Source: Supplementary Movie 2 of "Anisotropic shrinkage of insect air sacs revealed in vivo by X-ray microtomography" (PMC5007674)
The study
The authors use fast synchrotron X-ray phase contrast microtomography to follow the three-dimensional shape of the air-filled respiratory system in one live, mature bell cricket (Meloimorpha japonica). It was held in a ventilated plastic container to limit body movement, in normal oxygen at room temperature.

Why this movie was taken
It shows the respiratory structures over time from one viewing angle (0 degrees); companion movies show other angles. The imaged region covers the tracheae of the head and prothorax. Air spaces were separated from other tissue by pixel value and drawn as a yellow-orange 3D surface; there is no dye or marker, and the blue-grey background is empty. A red arrow points to the air sac, in the middle of the structures. Single panel. One 3D data set takes 0.5 s; the movie covers 13 to 38 s of the recording, with 1 s of movie equal to 5 s of real time. Some frames are repeats (about 50 distinct of 120). No clock or scale bar in the frames.

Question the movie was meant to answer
Do the air sac and the tracheal tubes change shape over time in a live cricket, and if so, where and how?

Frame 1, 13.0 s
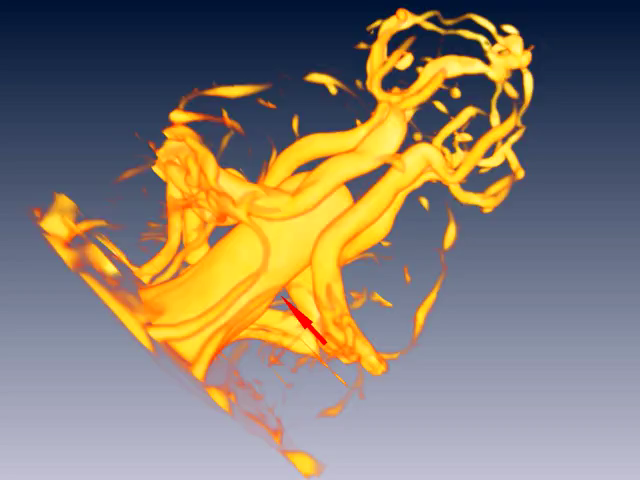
The cricket breathes through an air-filled network of cuticle-lined tubes that carries oxygen directly to the tissues, with haemolymph playing little part in that transport. Paired tracheal trunks run forward through the prothorax and split in the head into finer, looping branches, which probably supply the brain, eyes and mouthparts. On each side, tubes converge on a lateral cluster, probably near a spiracle or leg base. Between the trunks lies the air sac, a single broad chamber.

In insects generally, tracheae are stiffened by spiral cuticular thickenings (taenidia), while air sacs have few or weak ones. A sac can therefore collapse when muscles raise haemolymph pressure and refill by elastic recoil when it falls, working as a bellows that adds bulk flow to diffusion. The experiment asks whether this happens here, and whether the tubes deform too; each volume takes 0.5 s, so faster motion would blur.

At 13 s the sac appears well filled: it is wide and smooth-walled, with a rounded front end reaching between the trunks, which are also open and full. One frame cannot show whether this is peak inflation. The isolated fragments are probably narrow tracheae broken up by segmentation, and the straight rear edge is probably the limit of the imaged volume.

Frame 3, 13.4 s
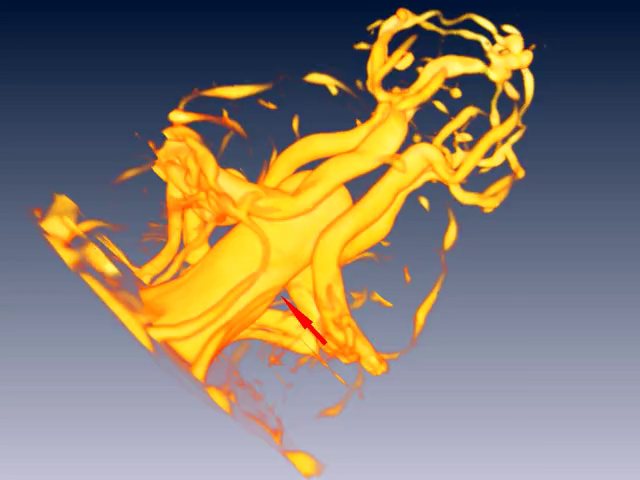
The air sac probably begins a compression here. Its rounded front end draws back slightly from the gap between the trunks, by 1–2% of the sac's width, and an air space beside it bulges into the slit between the two tubes of the neighbouring trunk. At the same time a small round air space in the head, next to the bend of the opposite trunk, shifts back toward the body. The trunks, lateral clusters and the sac's side walls keep their place, so the head and prothorax are not moving as a whole.

This is weak evidence on its own, because 0.4 s adds a single new 0.5 s scan. Three neighbouring changes in one scan fit a local push on the front of the sac, perhaps from muscle contraction, gut movement or a rise in haemolymph pressure in the neck, none of which is recorded. The stiffer trunks, probably held open by taenidia, would resist a push that a soft sac wall would not.

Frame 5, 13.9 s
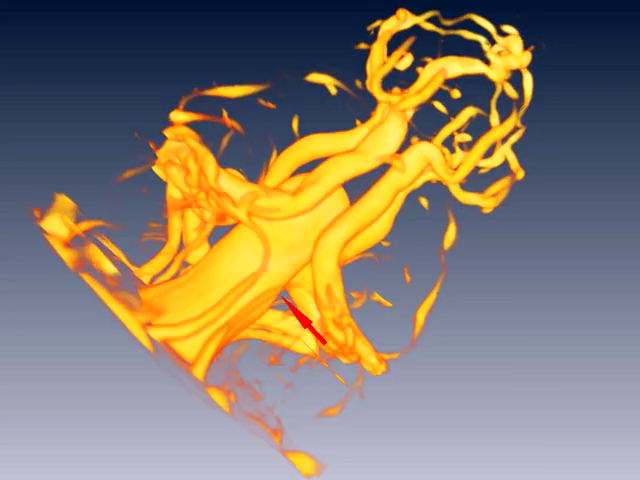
The front of the air sac is compressed: its rounded end pulls back sharply between the trunks, reaching about 5% of the sac's width behind its position at 13.0 s and widening the gap there. The air space beside it sinks back from its brief bulge, and the small round air space in the head moves farther toward the body. The trunks, the lateral clusters and the sac's side walls hold still, so this is a local stroke on a soft chamber and not a movement of the whole animal.

The retreat takes no more than two scans, about 0.9 s, which fits an active push better than a slow leak of air. The air that leaves the front end must go elsewhere, probably into the rest of the sac and the connected tubes. Muscle contraction, gut movement or a local rise in haemolymph pressure could squeeze the front, and the frames do not show which.

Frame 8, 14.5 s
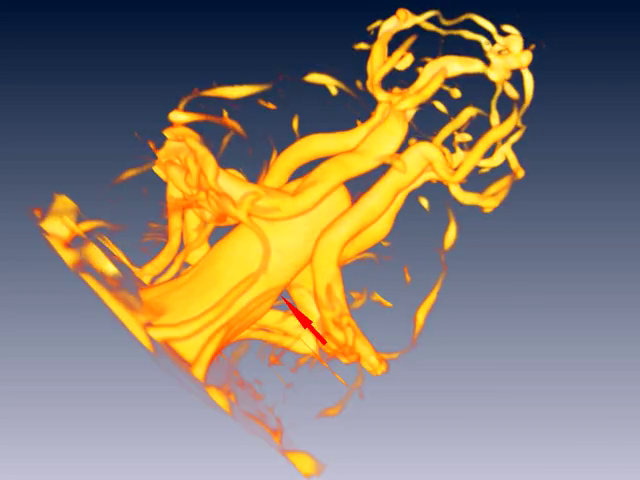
The air sac refills at its front. The rounded end moves forward again between the trunks and regains most of the length it lost by 13.9 s, so the compression and much of the refilling fit within about 1.5 s. The side wall on the arrow side bulges outward slightly at the same moment, while the trunks and lateral clusters stay in place.

Such a quick return fits elastic recoil of the wall once the squeeze ends, as in a bellows, although air pushed in from elsewhere could also do it. The neighbouring tissue has not relaxed yet: the small round air space in the head is still displaced toward the body by about half its own width, and the air space beside the sac has now withdrawn from the slit between the trunk tubes. The push was probably therefore carried by tissue around the sac, and the sac recovers faster than that tissue does.

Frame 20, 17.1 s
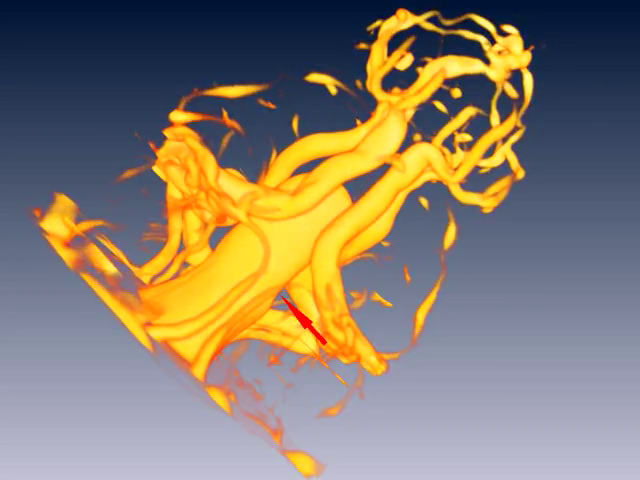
The air sac finishes one stroke and begins a slower one. Its front end pushes slightly farther forward at 14.9 s, then settles back by about 16 s, an overshoot that fits elastic recoil of a soft wall. The small round air space in the head drifts back toward its starting place over the same 2 s, as if the tissue around it were relaxing.

The side wall facing the lateral cluster holds its line until 16.0 s and then moves steadily inward, by about 1.5% of the sac's width at 17.1 s. The trunks, lateral clusters and tubes beside the sac stay put, so only the sac is narrowing. This inward movement is gradual and spread over several scans, unlike the sharp retreat of the front end. A slow rise in haemolymph pressure on that side, or gentle pressure from nearby muscle, could cause it, but neither is recorded.

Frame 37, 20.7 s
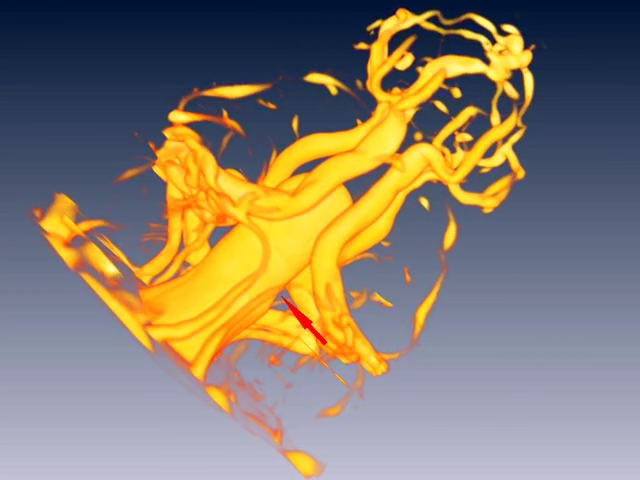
The air sac completes a slow squeeze and refill from the side. The wall facing the lateral cluster continues inward until about 18.1 s, when it has moved some 3% of the sac's width from its place at 16.0 s, then moves back out almost to that starting line by 20.7 s. The opposite wall shifts inward slightly and returns too. The trunks, lateral clusters and tubes beside the sac hold their course, so the movement belongs to the sac and not to the body.

This stroke takes about 4–5 s and has a smooth course, whereas the front end's stroke was over in about 1.5 s. The two probably have different drivers or act on parts of the wall with different stiffness. A slow rise and fall of haemolymph pressure would explain the gradual squeeze, and wall elasticity the return. In many insects the abdomen is the main pump, but it lies outside the imaged region.

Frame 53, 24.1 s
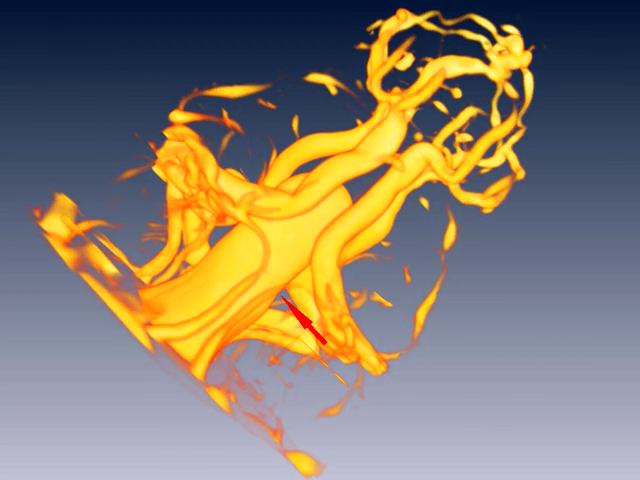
The air sac has refilled and now holds its shape for 3.4 s. The wall facing the lateral cluster stays within about half a percent of the sac's width of its outer position, and the rounded front end keeps its place between the trunks. The trunks, head branches and lateral clusters do not shift or narrow either.

After two kinds of stroke, this is the longest steady spell so far, and it looks like the resting phase of the cycle, with the pressure difference across the wall probably steady and the wall near its elastic resting shape. The side wall has returned to almost the line it held before its squeeze, as expected of an elastic chamber that empties a little and refills. Patches at the rear limit of the imaged volume alternate in brightness from scan to scan, an imaging effect and not air flow. Slow changes in depth could still be occurring, because this view shows only the outline.

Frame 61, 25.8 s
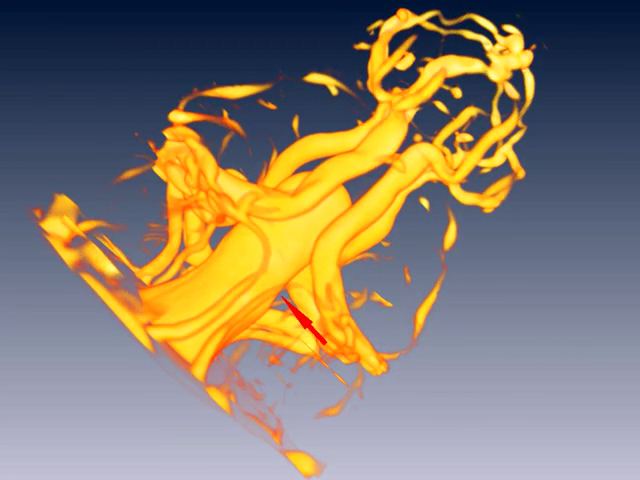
The air sac is compressed again, and both kinds of stroke return together. Its front end draws back by about 1% of the sac's width at 25.2 s and is already moving forward by 25.8 s. As at 13.4 s, the air space beside it bulges into the slit between the trunk tubes and the small round air space in the head shifts toward the body. These movements are weaker than in the first stroke but have the same directions, and they come about 11 s later, so the front end probably pulses repeatedly.

The side wall facing the lateral cluster also starts inward at about 24.8 s and has moved some 2% of the sac's width by 25.8 s, nearly 9 s after its earlier squeeze began. The trunks and lateral cluster keep their calibre and course, so the pressure, or whatever else squeezes the sac, deforms its soft wall and not the stiffer tubes.

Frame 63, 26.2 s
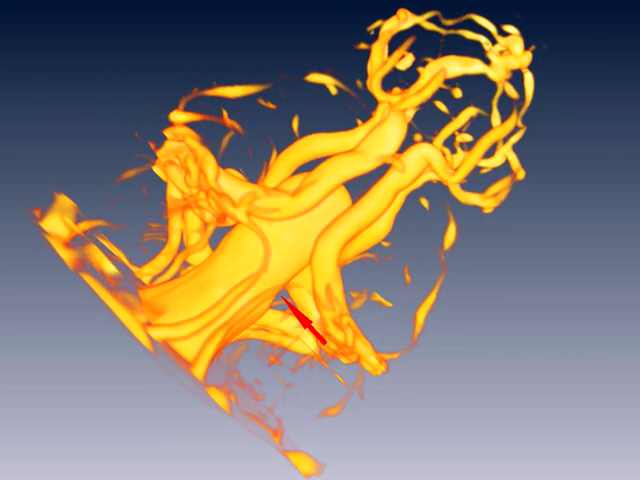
The air sac is in the middle of its combined stroke. The front end continues to recover, moving forward by about half a percent of the sac's width, while the side wall facing the lateral cluster continues inward by a similar amount. The front of the sac is therefore refilling as its side is still being squeezed, which means the two parts of the wall do not respond to a single pressure in step.

The air space beside the sac has almost sunk back to its resting level, and the trunks, lateral cluster and tubes running back from it keep their place. The 0.4 s interval adds one new scan, so each step is small, but both continue the direction seen over the preceding scans. Air could be shifting from one part of the sac to another, although the outline alone does not show where it goes.

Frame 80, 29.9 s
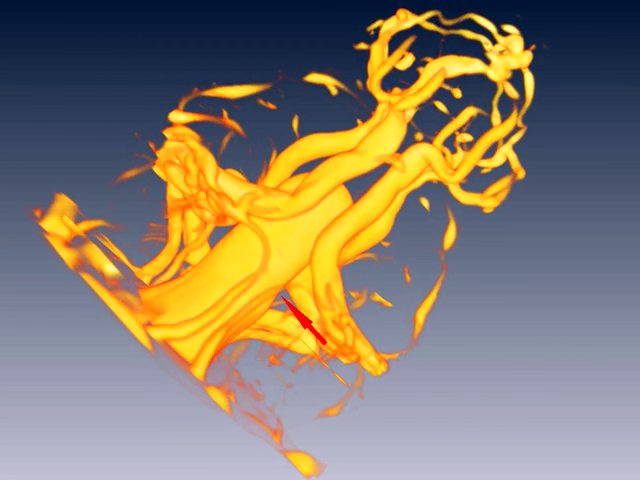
The air sac completes its second slow squeeze and refill. The side wall facing the lateral cluster reaches its innermost position at about 27.3 s, roughly 3% of the sac's width in from its rest line at 24.1 s, and then moves out again almost to that line by 29.9 s. Its previous innermost position was at 18.1 s, so the slow cycle takes about 9 s. The rounded front end has returned to its place between the trunks and stays there, and the trunks and lateral cluster hold their calibre and course.

Two cycles with similar depth and timing make a regular rhythm likely, one that works on the side of the sac without moving the tubes. A slow alternation of haemolymph pressure, perhaps set up by pumping elsewhere in the body, would fit, with elastic recoil refilling the sac. Neither pressure nor abdominal movement is recorded here.

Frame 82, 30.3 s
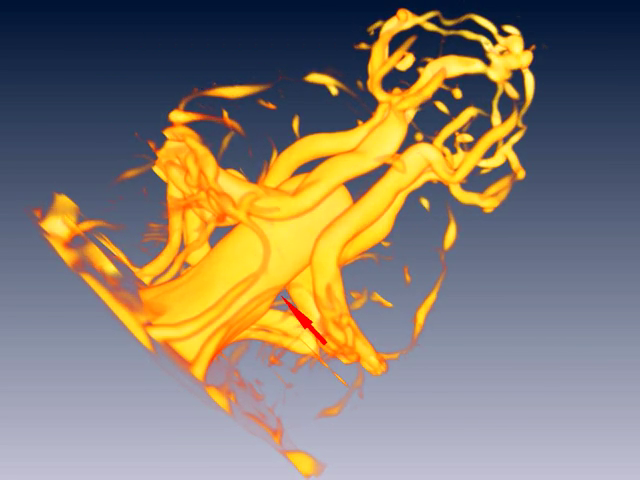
The air sac is back at rest and does not visibly change over this 0.4 s, which adds one new scan. The side wall facing the lateral cluster and the rounded front end keep their lines, as do the lateral cluster and the tubes running back from it. A patch at the rear limit of the imaged volume dims, but it alternates with successive scans and does not show air leaving the tubes beside it.

The wall has settled close to the line it held after the previous refill, so wall elasticity probably sets a preferred resting shape to which the sac returns after each squeeze. The pressure difference across the wall is probably steady for the moment.

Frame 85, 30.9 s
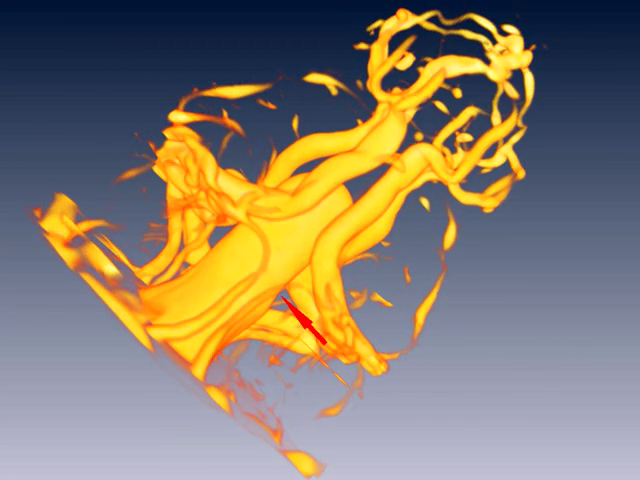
The air sac stays at rest over this 0.6 s, about one new scan. Its side walls and rounded front end keep their line between the trunks, and the tubes running back from the lateral cluster hold their calibre and course. Patches at the rear limit of the imaged volume change brightness again, in step with alternate scans and without the tubes beside them moving, so this is not evidence of air flow.

The side wall has now held its outer position for about 1 s after refilling, which fits the start of another steady phase like the one from 20.7 to 24.1 s. The pressure difference across the wall is probably steady, with the elastic wall holding the sac open. A change in depth would not show in this outline.

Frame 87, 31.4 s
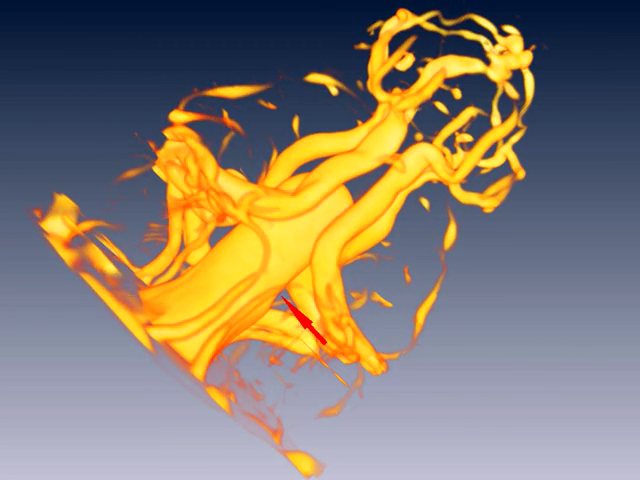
The air sac stays at rest over this 0.5 s, about one new scan. The side wall facing the lateral cluster and the rounded front end keep their lines, and the lateral cluster and the tubes running back from it hold their calibre. The narrow tube that arcs across the sac also keeps its curve; if it is attached to the sac wall, a local dimpling there would probably have bent or shifted it.

The steady phase now lasts about 1.5 s, from 29.9 to 31.4 s, with the pressure difference across the wall probably steady and the sac near its elastic resting shape. The previous steady phase lasted over 3 s, so this spell is still well within the pattern of squeeze, refill and rest.

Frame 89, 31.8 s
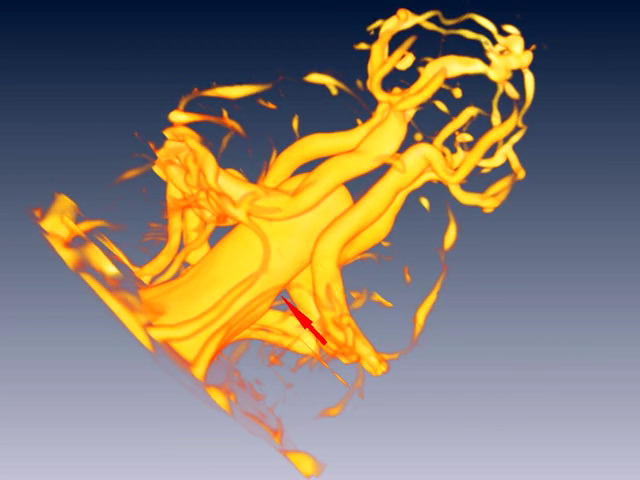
The air sac is still at rest, with no visible change over this 0.4 s, which adds one new scan. The sac's side walls, its rounded front end and the narrow tube arcing across it hold their lines, and the tubes running back from the lateral cluster keep their calibre.

The steady phase now lasts about 1.9 s, so the pressure difference across the sac wall is probably steady. The wall has already moved in and out twice in this recording, so the stillness here reflects the absence of a squeeze and not a rigid wall.

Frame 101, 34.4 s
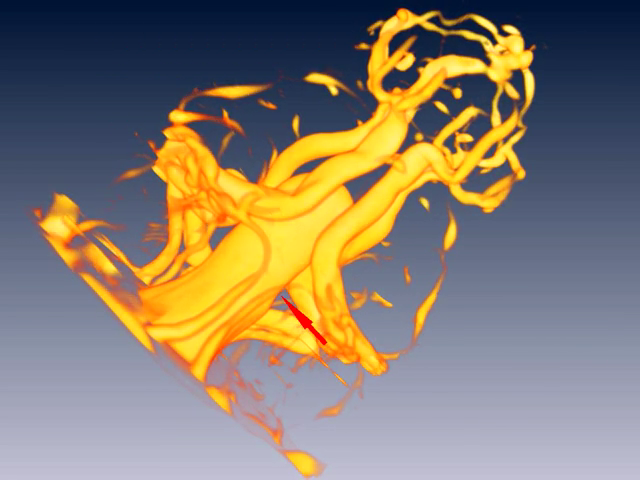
The air sac begins its third slow squeeze. The side wall facing the lateral cluster holds its outer position until about 32.9 s, then moves inward from 33.5 s, reaching about 2% of the sac's width at 34.4 s. The front end and the narrow tube arcing across the sac keep their lines, and the trunks, head branches and lateral cluster hold their calibre and course.

The previous squeeze began at about 24.8 s, so this one starts nearly 9 s later, in keeping with a regular slow rhythm. This time the side wall moves without any retreat of the front end, which shows that the two movements can occur separately. A gradual rise in haemolymph pressure, or pressure from nearby muscle, could press the soft wall inward while the stiffer tubes resist it. Neither is recorded here.

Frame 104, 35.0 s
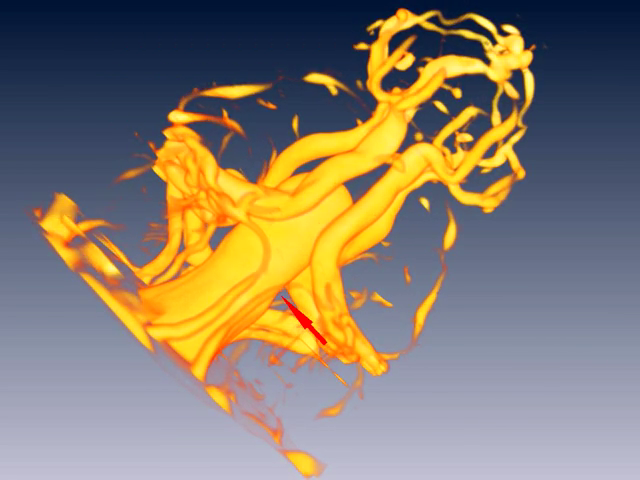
The air sac continues to narrow from the side. The wall facing the lateral cluster moves in slightly farther, and the opposite wall also shifts inward, so the sac is about 1% narrower than at 34.4 s. Its rounded front end and the narrow tube arcing across it hold their lines, and the tubes running from the lateral cluster back beside the sac keep their calibre and course.

Movement of both walls toward each other fits a squeeze on the sac better than a sideways shift of the prothorax, which would carry both walls the same way. The step is small because the interval adds about one new scan, but it extends the inward movement that began at 33.5 s. Patches at the rear limit of the imaged volume alternate in brightness between scans, an effect of imaging and not of air movement.

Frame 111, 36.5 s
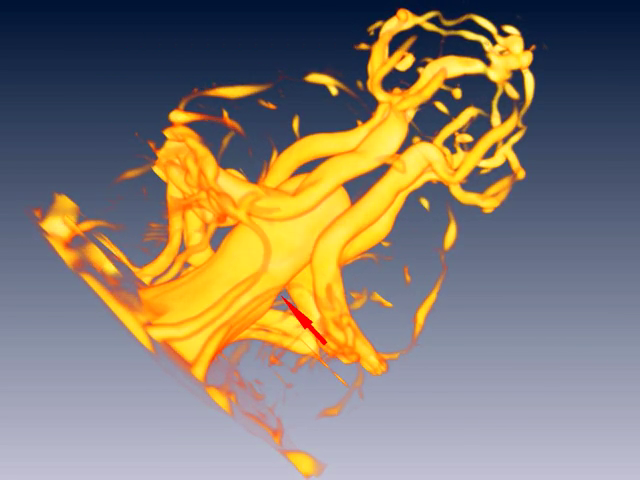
The air sac is compressed from the side and the front together. The wall facing the lateral cluster moves in to its innermost position so far, nearly 4% of the sac's width from its last resting line. From 36.1 s the rounded front end also draws back between the trunks, by about 2% of the sac's width at 36.5 s. As in the two earlier front strokes, the air space beside the sac first bulges into the slit between the trunk tubes, and the small round air space in the head shifts toward the body. The trunks and lateral cluster stay still.

The front end was last drawn back at 25.2 s and before that at 13.9 s, so its brief strokes come about 11 s apart, whereas the slow side squeeze recurs about every 9 s. The two rhythms therefore drift relative to each other, and here their inward phases coincide. They probably have different drivers, which the frames do not show.

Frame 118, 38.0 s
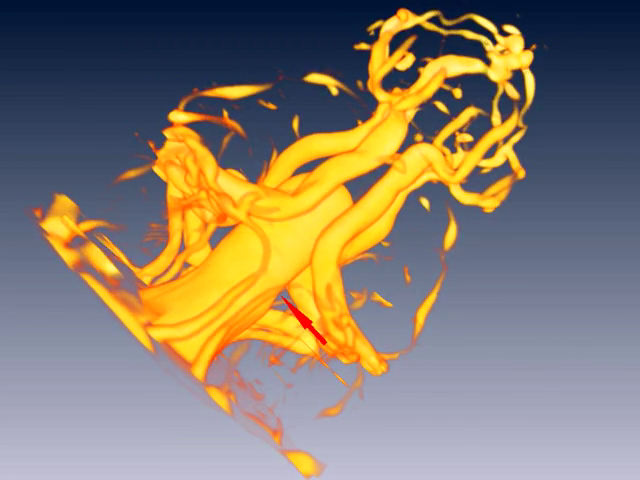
The air sac refills at the front and begins to refill at the side. From 36.5 to 37.6 s its rounded front end advances between the trunks by nearly 4% of the sac's width, narrowing the gap there, and then settles back a little at 38.0 s. The same overshoot and settling followed the first stroke, as expected of a soft wall recoiling when a brief squeeze ends. The side wall facing the lateral cluster moves outward about halfway to its resting line.

The small round air space in the head is displaced farthest at 36.9 s, just after the front end's deepest retreat, and is nearly back in place by 38.0 s. The trunks and the narrow tube arcing across the sac stay put, so whole-body movement does not explain the change. A fall in haemolymph pressure or air pushed in from elsewhere could refill the sac while the tubes, probably stiffened by taenidia, keep their calibre. The frames do not show which muscles or spiracles act, or how much air moves.

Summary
The cricket carries oxygen through air-filled, cuticle-lined tubes. Paired trunks cross the prothorax and divide into looping head branches, with one broad air sac between them. In other insects, soft sacs act as bellows: a rise in haemolymph pressure squeezes them and wall recoil refills them, while taenidia hold the tubes open.

The sac is compressed and refilled repeatedly, but by small amounts. Its front end draws back briefly at 13.9, 25.2 and 36.5 s, about 11 s apart, by roughly 1–5% of the sac's width, and recovers within one or two seconds, overshooting slightly after the first and third strokes. Its side wall facing the lateral cluster moves in and out slowly, innermost at 18.1, 27.3 and 36.5 s, about 9 s apart, by 3–4% of the width, with rests between. The trunks and lateral clusters do not move.

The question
Yes for the sac, and not detectably for the major tubes. The sac changes shape in two places with two rhythms: brief pulses at the front and slower squeezes at the side. The trunks, lateral clusters and tubes beside the sac hold their course throughout, which rules out body movement as the cause.

This outline understates the change. In the companion cross-sections, a slice showing the slow rhythm loses about 13% of its area in each cycle, and another shows brief losses of about 3–4% near 14, 25 and 36 s, matching the front pulses here. What drives the strokes, and how much air they move, is not shown: no pressure, muscle activity, spiracle state or gas exchange was recorded.

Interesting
1. The front and side of one sac keep different rhythms, about 11 and 9 s, so their phases drift and coincide at 36.5 s. One pressure acting evenly on the whole sac would not do this. In a beetle, haemolymph pressures in thorax and abdomen can be partly isolated (PMC6465363), so separate local drivers are plausible here. Confidence is high for two different time courses and low for the cause. Record pressure, abdominal movement and neck and prothoracic muscle activity during tomography.

2. The slice with the slow rhythm is smallest near 16, 24 and 33–34 s, about 2–3 s before the side wall is innermost in this view. A squeeze could be travelling along the sac, moving air in one direction. Confidence is low, because the slice's position relative to that wall is uncertain. Measure sac area at every level in each volume and look for a delay along its length.

3. A small round air space in the head, beside the trunk's bend, shifts toward the body at each front pulse, by up to half its width, and returns more slowly than the sac. An air space next to the sac's front also bulges and withdraws. Local tissue is therefore probably moved by muscle or gut contraction, and the sac may be pressed by it. Confidence is high that they move together and low for the cause. Follow the unsegmented muscle, gut and neck tissue through a pulse, with a dead cricket as a control.

